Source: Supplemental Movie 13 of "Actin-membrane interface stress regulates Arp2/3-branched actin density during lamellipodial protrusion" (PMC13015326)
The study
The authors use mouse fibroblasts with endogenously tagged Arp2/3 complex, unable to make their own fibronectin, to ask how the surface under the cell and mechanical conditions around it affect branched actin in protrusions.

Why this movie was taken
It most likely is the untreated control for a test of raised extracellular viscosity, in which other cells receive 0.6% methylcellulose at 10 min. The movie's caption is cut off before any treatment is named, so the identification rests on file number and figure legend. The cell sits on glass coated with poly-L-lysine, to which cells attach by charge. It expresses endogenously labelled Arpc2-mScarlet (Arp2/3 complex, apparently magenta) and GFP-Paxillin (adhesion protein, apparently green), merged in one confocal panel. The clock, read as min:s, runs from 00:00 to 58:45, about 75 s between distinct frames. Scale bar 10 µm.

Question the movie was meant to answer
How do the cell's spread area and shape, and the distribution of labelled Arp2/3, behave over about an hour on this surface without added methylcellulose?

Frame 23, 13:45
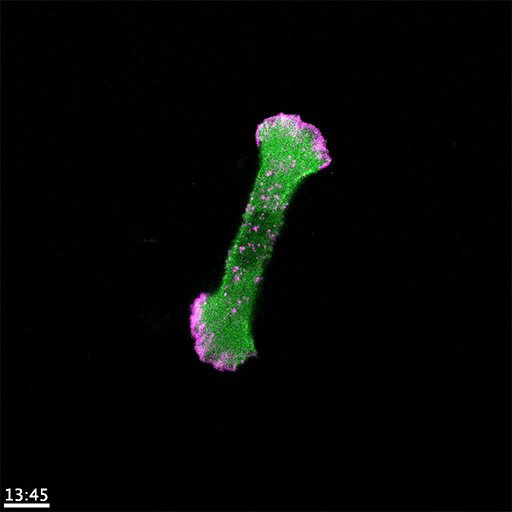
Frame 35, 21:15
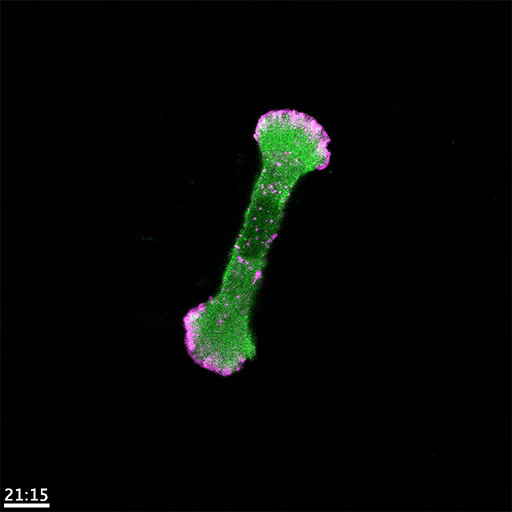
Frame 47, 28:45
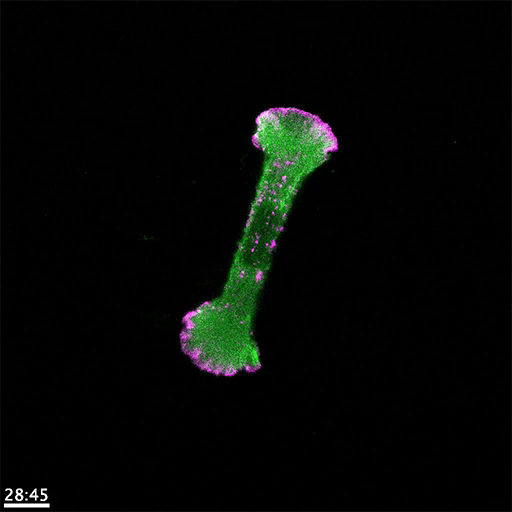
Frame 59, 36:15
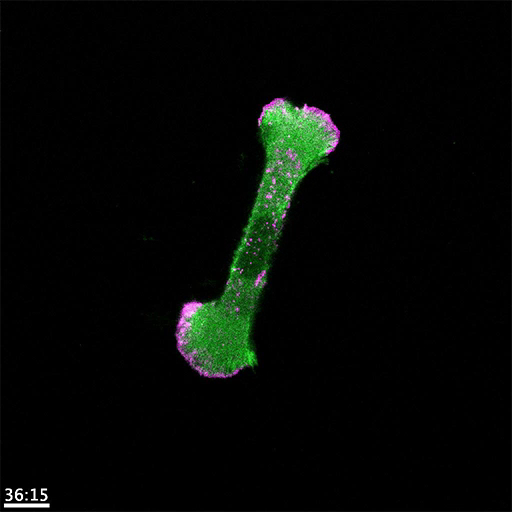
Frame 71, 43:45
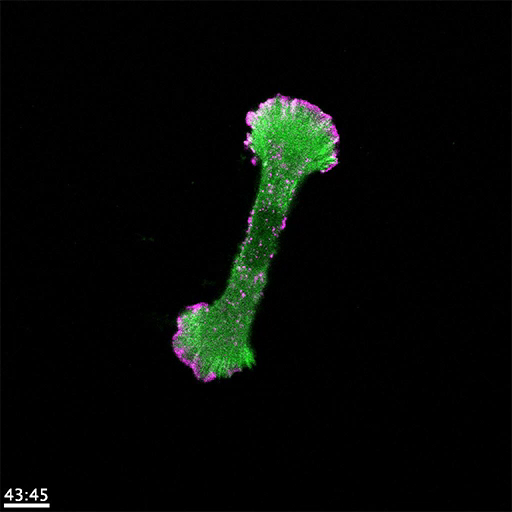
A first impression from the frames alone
A substrate-fixed hotspot on the shaft where Arp2/3 repeatedly reassembles. The notes treat the shaft patches as separate transient assemblies. In the ordered close-ups, most appear at nearly the same place: around 10:00, weakly at 15:00-17:30, clearly at 20:00-37:30, again at 42:30-46:15, and as the dense patch at 51:15-56:15, with remnants to the end. By eye the spread is about 1-2 µm, while the presumed nucleus slides several micrometres. A site that loses and regains Arpc2 suggests spatial memory: a clathrin plaque or reticular adhesion that re-nucleates branched actin, a ventral adhesive spot, or local substrate texture. It never makes a lamellipodium, so Arp2/3 there is uncoupled from protrusion. Recurrence is seen; the cause is inferred.

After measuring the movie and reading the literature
Branched-actin patch stays near one spot
In one fibroblast, a patch of the branched-actin machinery fades and brightens again at nearly one place relative to the glass while the nucleus slides past; why it stays there is not known.

The first reader's hotspot is real, in one cell and at one site. Its cause could not be tested: there is no clathrin, integrin or actin marker, no depth information and no second cell with a still shaft.

What is seen. The movie has 48 distinct images and drifts by up to 14 pixels at the start; three debris specks give the same correction. Afterwards one place on the right shaft margin stands out. An Arpc2 patch occupies it in more than 80% of images, against at most 45% after shuffling along the shaft. The nucleus edge wanders about 8 um. The patch keeps its place to 0.5 um relative to the glass, 2.1 um relative to the nucleus and 0.8 um relative to the fan end. The last contrast is modest, so a site held by the nearly motionless neck is not excluded.

"Repeatedly reassembles" is too strong. Scattered patches at 7:30-10:00 are followed by one long episode from 15:00 to 37:30, a local fade at 40:00-41:15, a weaker return, a partial fade at 47:30-50:00 and a dense patch at 51:15-56:15. Some signal remains within a few pixels in every image from 11:15. It is a persistent site with two dips.

A further clue lies outside the cell. From the first image a small green spot sits just beyond the edge, 1.1 um from the future hotspot, still to half a pixel while the raw field moves ten. The patches start as the edge reaches it, and the long episode starts when the cell covers it stably. This suggests a glass-attached seed, my leading explanation at 40%. The counts speak against a general rule: of seven fixed spots on this margin, three were covered for long and only one of these carries a strong hotspot. I estimate a 30% chance of such proximity by luck. Both fades occur with the spot covered, and patches also occur with it uncovered. Spot colour does not separate footprint from debris. Paxillin does not rise with Arpc2.

None of four other movies opened repeats it; three were measured, further from the edge than here, and one was only viewed.

Figure 5 shows this cell only at its start and end, and plots area and leading-edge Arp2/3; the supplement's caption confirms an unperturbed control. The nearest opened work describes fixed clathrin lattices under Arp2/3 control and reusable integrin scaffolds. What is left as new is one well-localised record of endogenous Arp2/3 at an unidentified site: a new case of a known kind.

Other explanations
1. Edge geometry: a small ruffle or cortex site at the concave shaft/fan junction (about 25%). For: it lies within a few px of the margin and the neck is nearly stationary, so substrate-fixed and cortex-fixed are poorly separated. Against: the fan end extends about 5 um and the patch holds its substrate position better (0.49 vs 0.80 um), modestly.
2. Clathrin plaque or reticular adhesion with recurring branched actin, not tied to the visible spot (about 20%). For: fixed, long-lived, no paxillin gain (green ratio 1.11 on, 1.12 off), precedent in print. Against: no marker; large (1-2 um, elongated); only one strong site.
3. A naturally long-lived punctum or cluster with no special site (about 10%). Random independent placement is rejected by the shuffles, but ordinary persistence is not modelled; four other margin sites reach 0.40-0.46.
4. Organelle moving with the nucleus (<5%): nucleus-frame spread is four times larger. Focus change: the dips are local relative to other shaft puncta, but local height change is not excluded.
5. Drift, duplicate frames or hot pixel (<1%): measured and removed.

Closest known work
Nearest opened: PMC5511353 (passages): flat clathrin lattices are substrate-associated, long-lived hubs controlled by N-WASP and Arp2/3. Same: a fixed site with Arp2/3-dependent activity. Differs: clathrin is identified there; here it is unknown. What remains as new is only a 45-minute record of endogenous Arpc2 at one margin site with two partial dips, next to a fixed spot.
PMC9576739 (opened, passages): branched actin around flat clathrin structures, returning after CK-666 washout. Differs: drug-synchronised, smaller scale, 10-min movies.
PMC10920918 (opened, passages): stable integrin alphaVbeta5 scaffolds reused by focal and reticular adhesions; retraction-fibre footprints as spatial memory. Differs: Arp2/3 not followed in the passages read.
PMC6148028, PMC8257581, PMC8185649 (abstracts only): frustrated-endocytosis plaques; migration guided by spatial memory; WAVE at saddle curvature.

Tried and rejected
Nucleus-frame and fan-end alignment: both cluster the patch less well than the glass frame. Paxillin enrichment: none overall (correlation of site Arpc2 with green ratio 0.18), although within the patch red and green pixels correlate at 0.45, which may be shared edge shape or colour compression. Fixed spots as general seeds: came out against (1 strong site of 3 covered). Repeat in other movies: 0 of 4. Brightness of the spot as proof of a footprint: inconclusive, because debris ratios span the same range.

